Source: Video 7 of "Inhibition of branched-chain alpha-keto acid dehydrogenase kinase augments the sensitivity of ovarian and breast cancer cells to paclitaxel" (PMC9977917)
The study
The authors test how blocking BCKDK, a mitochondrial kinase that controls the breakdown of branched-chain amino acids, affects the response of ovarian and breast cancer cell lines to the microtubule-targeting chemotherapy drug paclitaxel.

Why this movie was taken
It is one of a set of example videos used to classify the behaviour of single cells under the drugs. It shows MDA-MB-468 human breast cancer cells in a 96-well plate, treated with paclitaxel plus the BCKDK inhibitor DCBC. By the methods, DCBC (100 µM) was given 48 h before paclitaxel (9.5 nM). This line was chosen partly because its cells are flat in interphase, so changes in shape are easy to see. Single greyscale panel of transmitted-light appearance; no fluorescent marker is mentioned. The methods give one image every 17 min for 24 h after paclitaxel was added; the supplement says one second of video is 8.5 min of real time. About 82 distinct images, many repeated. No clock or scale bar is visible.

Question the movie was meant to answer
How do the shape, division and fate of individual cells change, if at all, during the recording?

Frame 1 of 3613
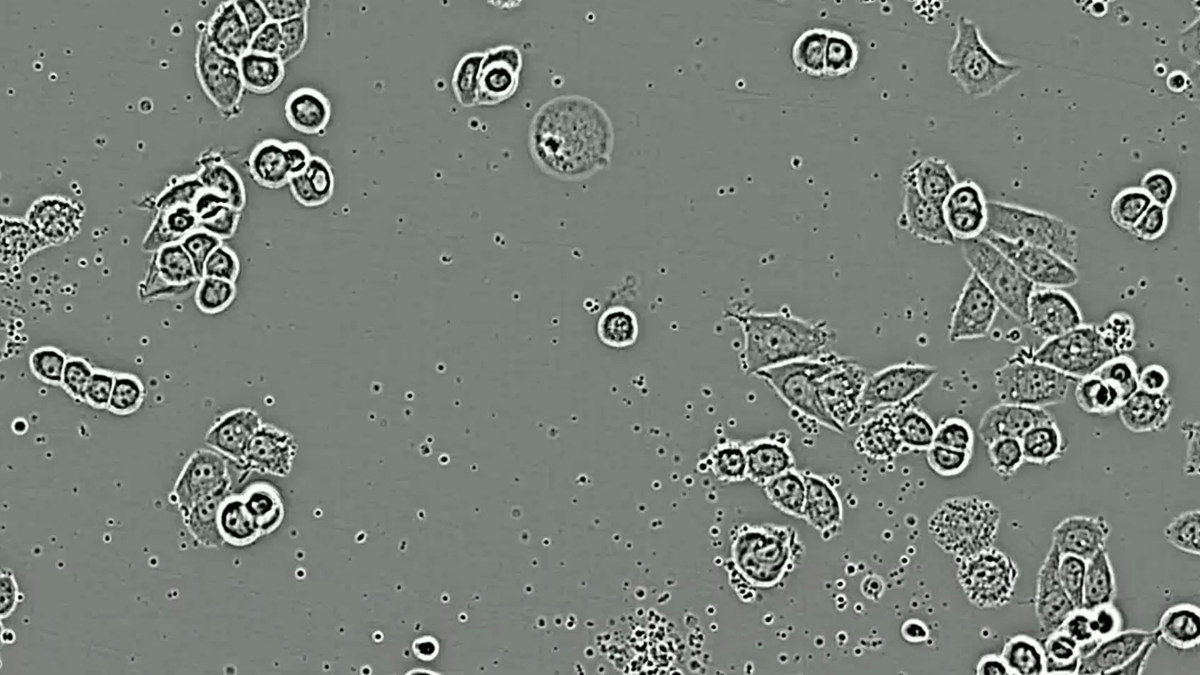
These MDA-MB-468 breast cancer cells spread flat on the plate through interphase, then round up for mitosis as the cortex stiffens and adhesions loosen, build a microtubule spindle, divide and flatten again. Paclitaxel binds β-tubulin in microtubules and suppresses their dynamics, so chromosomes attach poorly and the spindle checkpoint can hold a cell rounded. From other work, held cells may die, slip out undivided or divide abnormally, and low nanomolar doses often produce multipolar divisions. BCKDK normally phosphorylates and restrains the mitochondrial complex that oxidises branched-chain keto acids. DCBC should lift that brake, and the cells have had 48 h to adapt; whether this alters their fate under paclitaxel is the question.

The population starts out mixed. Many cells are in interphase, spread in small islands with nuclei and dark nucleoli visible without a label. Others are compact with bright, thick edges, several as touching pairs. Some pairs may be recent daughters, but intact nuclei in many suggest poor spreading rather than mitosis, so roundness alone cannot score division here. A few cells are granular and blebbed, and one swollen, pale cell resembles a ruptured ghost. With scattered debris, this suggests death preceded the recording, though one frame cannot assign it to DCBC, paclitaxel or background loss.

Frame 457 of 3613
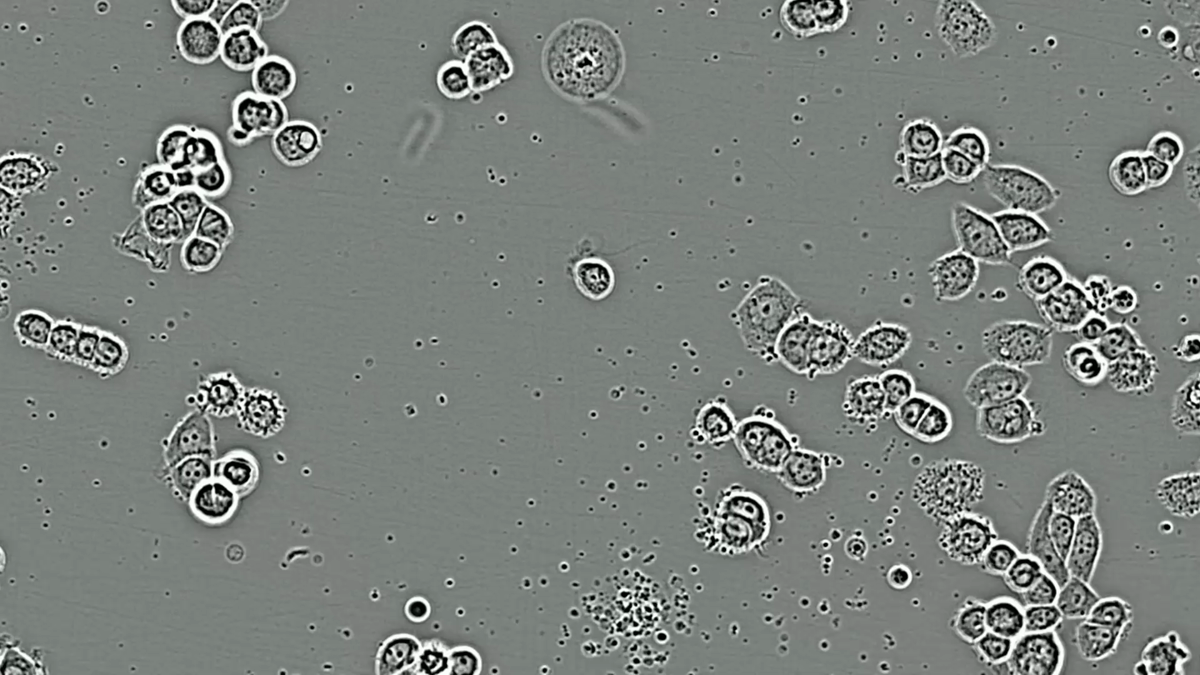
Over about two hours, many interphase cells pull in without entering mitosis. In the central and right-hand islands, pointed edges retract and outlines become rounder and beaded, yet nuclei and nucleoli stay visible. Actomyosin contraction and loss of adhesion are the probable mechanism. The trigger could be paclitaxel, metabolic stress from DCBC or handling of the plate, and this movie alone cannot separate them.

One cell does appear to enter mitosis. The larger cell of the lower-left touching pair is already round but keeps two nucleoli for the first 17 minutes; by about 35 minutes they are gone and a clear band soon crosses the cell, fitting nuclear envelope breakdown and chromosomes gathered on a spindle. At the lower-right island, very bright rounded cells with dark centres give way to a chain of small, nucleated cells, which fits mitotic exit, though overlap prevents a daughter count.

The opposite happens on the right: within one 17-minute step, two compact cells beneath a flat neighbour come to share one spread outline holding about three nuclei, as if daughters had rejoined after incomplete cytokinesis.

The granular cells stay attached and the ghost, after one early shift, stays put, so no new wave of death is obvious.

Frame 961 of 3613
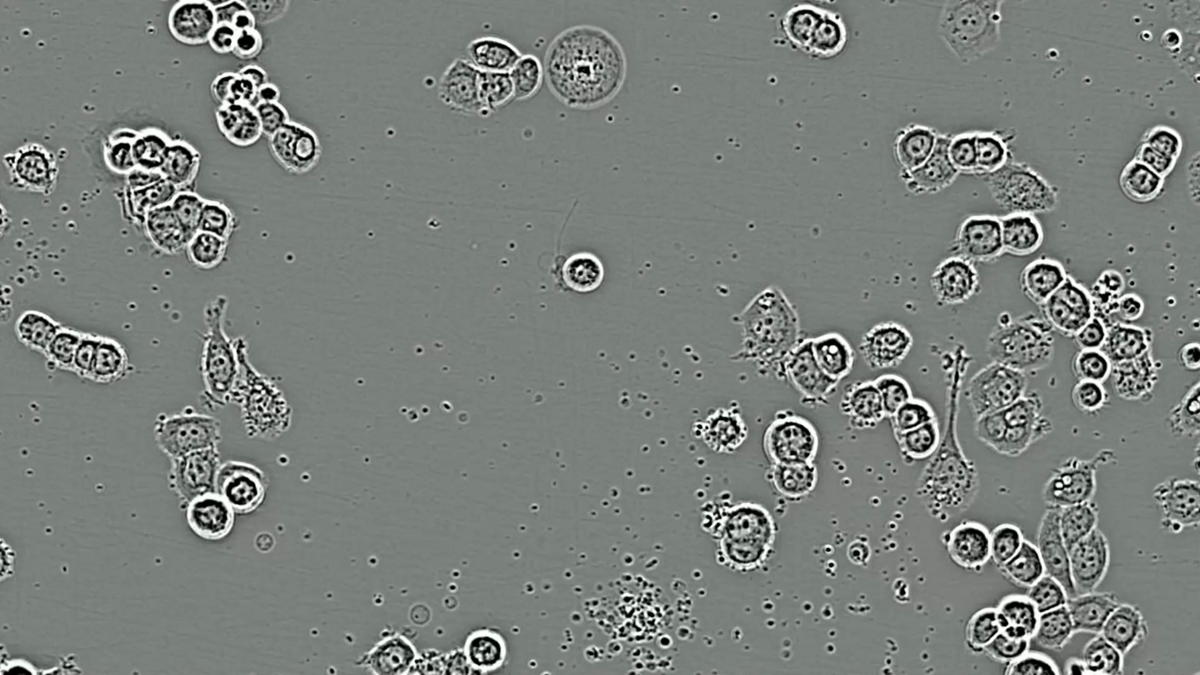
Several cells now reverse the earlier retraction, so it was not simply a step toward death. On the left, two rounded cells with spiky surfaces spread and lengthen over about two and a half hours, with processes extending, and a flat granular cell on the right sends out a long, thin process. Adhesion and actin-driven protrusion therefore still work, probably with microtubules too altered for stable polarity. Granularity and beading alone do not mark a dying cell.

Division also continues. In the small cluster beside the swollen ghost, a large rounded cell without a visible nucleus breaks into lobes and, within about half an hour, resolves into two smaller cells; these and their neighbours then flatten into an island with visible nuclei. In the right-hand island, a bright rounded cell gives way to a small nucleated one beside another, which fits mitotic exit, but the daughter count is unclear.

By contrast, the larger cell of the lower-left pair stays round without nucleoli throughout, compatible with prolonged mitosis. Its partner is also round, but a thin, flat skirt of cell now shows around it, so it may sit on or inside another cell. Near the lower-right chain, a granular, spiky cell smooths into a bright sphere, perhaps entering mitosis.

In the upper-left chain, rounded cells are replaced by clustered smaller spheres, fitting either apoptotic fragmentation or abnormal, perhaps multipolar, division.

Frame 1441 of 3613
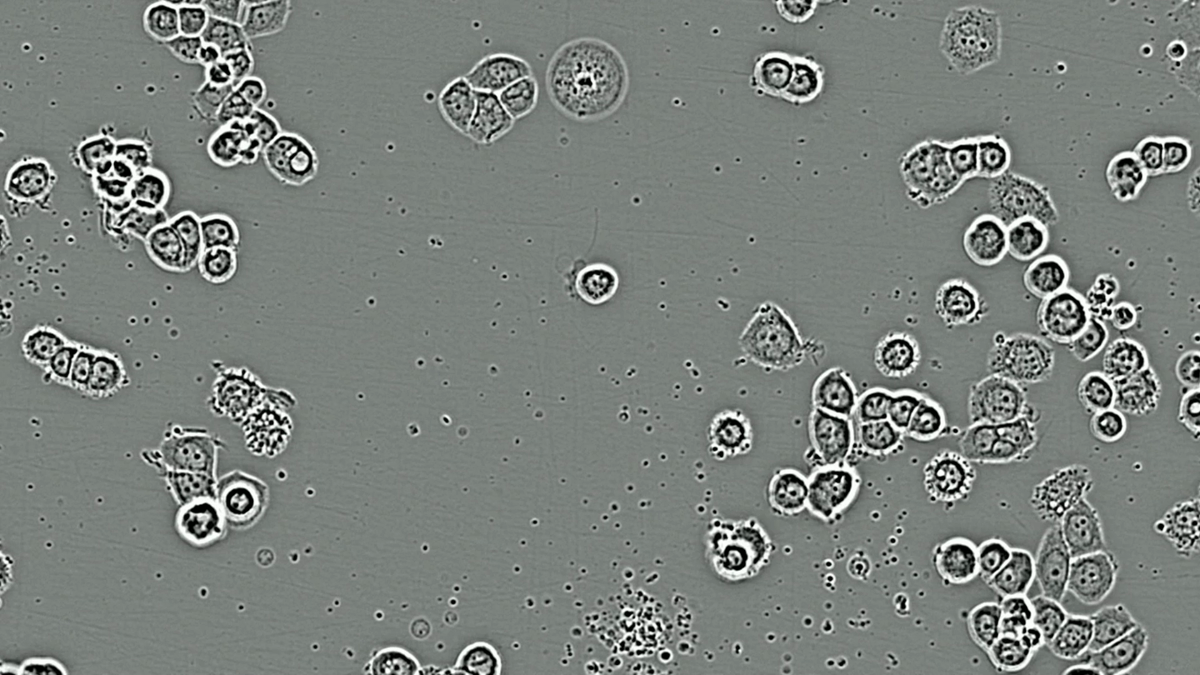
Cell shape in this culture keeps cycling between spreading and retraction, and retraction can be fast. The cell with the long process holds it for about another hour and a half, its tip reaching a rounded cell above, then draws it in within a single 17-minute step to become a rounded, beaded cell. Actomyosin contraction after the process tip loses adhesion is the probable cause; paclitaxel-altered microtubules may fail to support the extension. The elongated pair on the left also retracts, briefly re-extends and rounds again, so its earlier spreading was not stable recovery. The isolated central cell, round until now, puts out a thin skirt, flattens only partly and rounds again. None of these changes need involve mitosis.

Neighbour contact seems to favour steadier spreading: the four cells beside the ghost settle into a flat island with straight shared borders, consistent with intact cell–cell adhesion.

The larger lower-left cell has now been round for over six hours with no nucleoli visible for most of that time, strengthening but not proving mitotic delay. In the upper-left chain, some of the small bodies begin to flatten and show nuclei, which favours division products over fragments. No clear new wave of death appears.

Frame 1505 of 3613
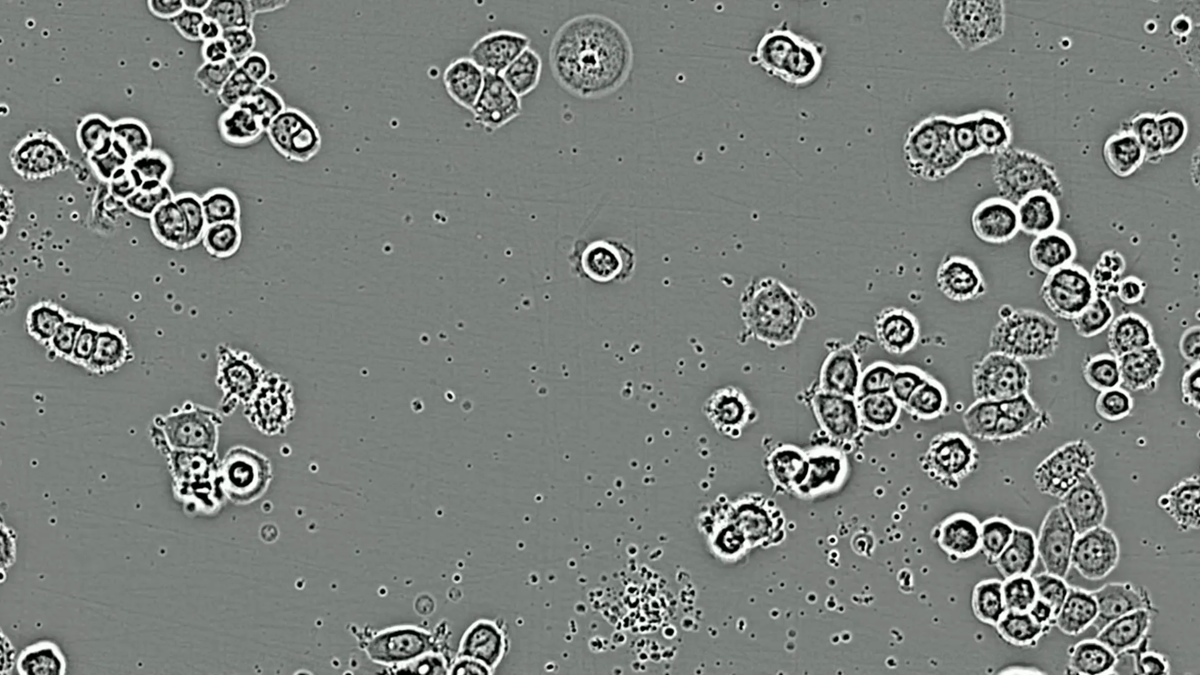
The larger cell of the long-rounded lower-left pair now leaves that state abruptly. Within one 17-minute step its smooth, round outline breaks into dark, bulging lobes, while its partner stays round with a dark centre. After more than six hours without visible nucleoli, this could be death during a mitotic delay, with actomyosin contraction driving blebs where membrane detaches from the cortex. A multipolar attempt at cytokinesis, or violent cortical activity at mitotic exit, would look similar, so later re-spreading or fragmentation must decide. The partners' different outcomes show that fates diverge even between touching cells.

Below the compact central-right island, a cell that had been round for some time and then turned angular contracts into a dense, thick-edged body with no clear nucleus. An irregular mitosis is possible, but early death remains open.

Elsewhere, the small upper-middle pair tightens into one smooth outline, while the isolated central cell again puts out a thin skirt, continuing the nonmitotic shape cycling. The island beside the ghost stays flat.

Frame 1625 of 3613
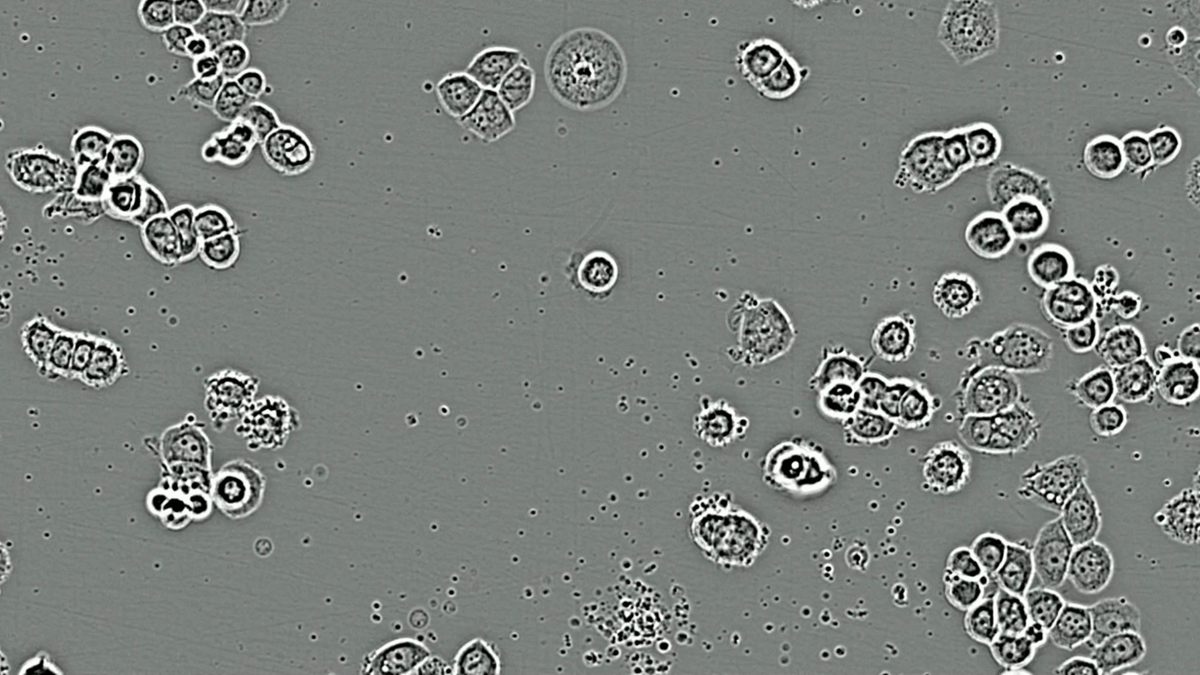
The lobed lower-left cell now resolves into a few large, smooth spheres. Over about 35 minutes its dark lobes separate into four or so round bodies beside a flat neighbour that stays attached. So few and such large pieces fit a multipolar attempt at cytokinesis at least as well as apoptosis, in which caspase-driven contraction would be expected to keep breaking the cell down. Its partner remains round with a dark centre, so the fates still differ. A dense cell in the upper-left chain also resolves into about three lobes, which could be fragmentation or multipolar division, while small bodies above it are now flat and nucleated.

Division is clearer in the lower-right island. The cell at the chain's end, a granular cell that rounded up more than four hours ago, splits within the last 17 minutes into two dark bodies with a few small blebs between them. Mitotic delay followed by division is the likeliest reading, and it shows that a granular surface earlier did not mean death. In the central-right island, attached cells retract and one becomes compact and dark-centred, consistent with mitotic entry.

The dense pair below that island merges into one outline around dark inner bodies. Overlap, cell-in-cell invasion or death could explain this. The upper-middle pair relaxes, again showing two nucleated cells.

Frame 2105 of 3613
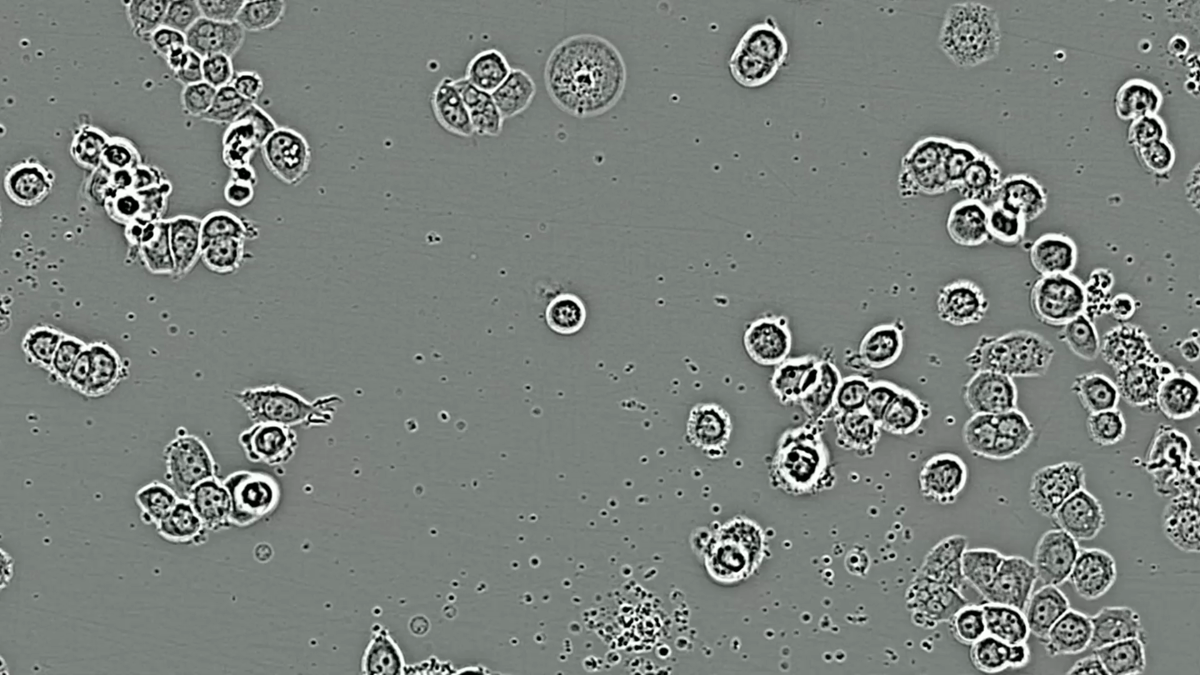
The lobed lower-left cell survives as two cells. Its spheres persist for roughly an hour, then flatten within about half an hour into two small, attached, nucleated cells; the third cell there is the original flat neighbour, which the lobes had partly covered. Several lobes but only two products fit a multipolar division with partial failure of cytokinesis, so that lobes rejoined. Partial cytokinesis failure of this kind has been filmed in other multipolar divisions (PMC10602348). Chromosomes probably segregated unequally, though a DNA label would be needed to show that. The touching partner is still round after nearly ten hours.

That outcome weakens lobing as a sign of death. In the upper-left chain, many small bodies are now attached, nucleated cells, while some there and in the left-hand cluster stay dense, so fragmentation remains possible for those.

In the lower-right island, the two new bodies flatten into thin, granular cells, each apparently holding several small nuclei, as expected if chromosomes were scattered; compact cells nearby also flatten against neighbours.

Nonmitotic cells stay motile. A flat right-hand cell extends a process toward the central-right island and withdraws it within about an hour and a half, while an angular cell rounds up and joins that island. One granular left-hand cell elongates again and its companion rounds up.

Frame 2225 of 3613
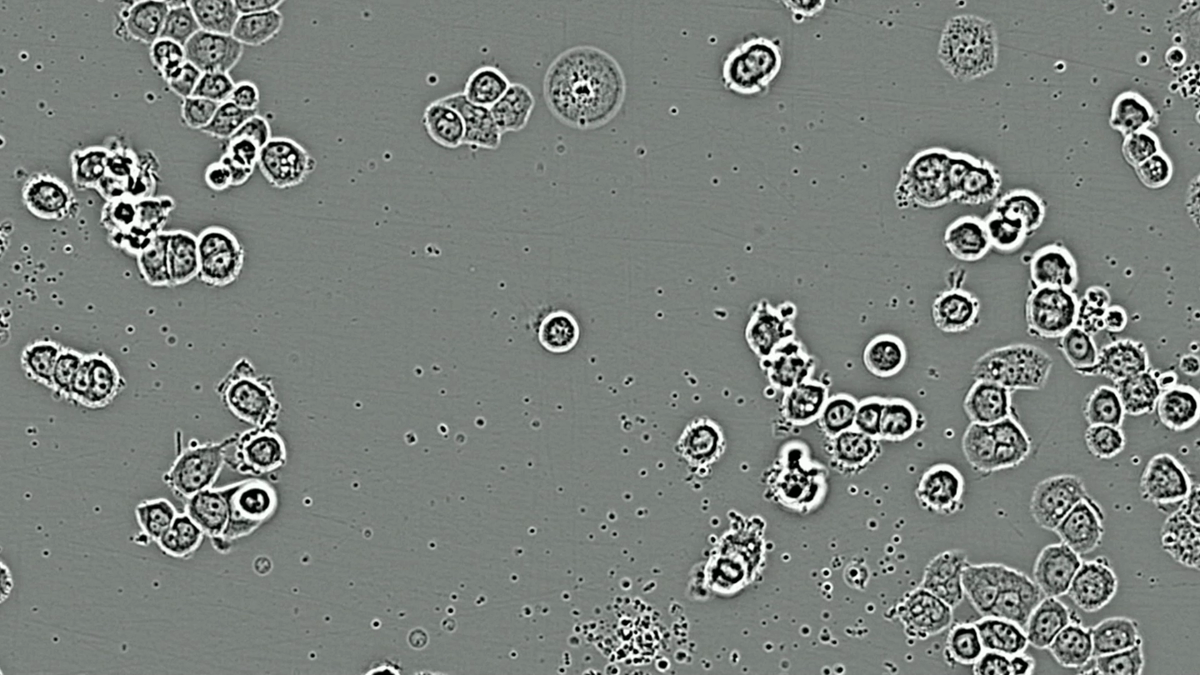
Two separate cells appear to become one over these 35 minutes. In the lower-right island, two neighbours that had flattened side by side lose the bright border between them within one or two image steps, leaving a single outline around two nuclei. Cells formed earlier by division may have stayed joined and reopened into each other, as in failed cytokinesis; fusion or close overlap cannot be excluded, and without lineage tracing their relation is a guess.

Interphase shape cycling continues. On the left, the elongated cell keeps its spread form at first, then pulls in its processes and rounds up, while a cell in the attached cluster below turns angular and reaches toward the rounded cell above it. In the central-right island, overlapping cells pull into a beaded chain whose outermost members develop knobbly, bleb-like edges. Beside it, an oval cell becomes a smooth sphere but still seems to show nucleoli, so mitosis is not established.

The dense cell below that chain pushes out a smooth lobe with dark contents, over a granular body. Cortical blebbing during death is plausible, but lobes may also come from abnormal division.

The long-rounded lower-left cell sits on or within a flattened cell whose own nucleus lies to one side. Overlap or cell-in-cell invasion could explain its persistent roundness, so mitotic delay is less secure for this cell than for its former partner. A similar rounded body stays associated with a granular cell that elongates near the bottom centre.

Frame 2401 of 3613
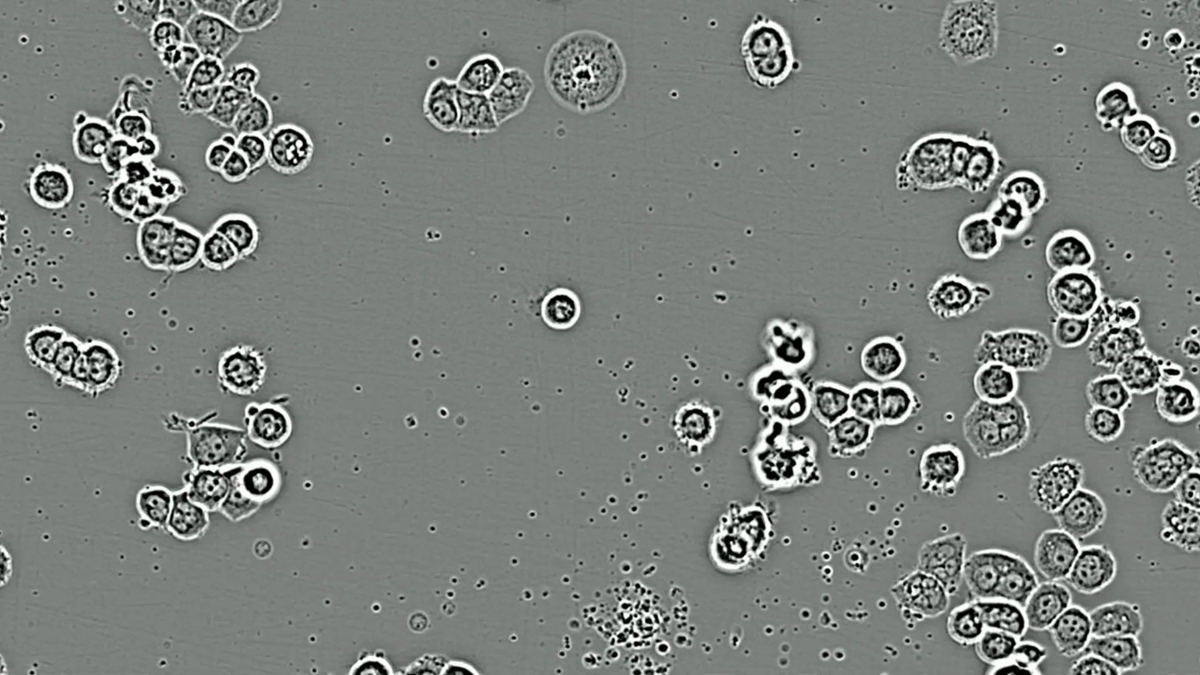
Contraction in these cells is sudden rather than gradual. The left arm of the central-right island stays angular and beaded for most of the roughly 50 minutes, then pulls into dense, overlapping bodies within the last image step of 17 minutes, probably as actomyosin contraction overcomes weak adhesion. Death is possible there, but the lobed cell just below has kept its lobe without disintegrating. The elongated left-hand cell extends a branched process, then withdraws it and rounds up equally fast.

The small, dense bodies in the upper-left chain now look like discrete cells, some with visible nuclei, favouring abnormal division over fragmentation.

In the right-hand trio, the middle cell rounds into a sphere and its nucleoli disappear, which fits entry into mitosis. The flat body below still holds about three nuclei in one outline, as it has since the two compact cells there came together at the start. So it is most likely one multinucleated cell, and it stays spread and attached, but the nuclei arose before this recording shows how.

One flat lower-right cell turns granular beside its smooth partner, while the lower-left rounded body persists.

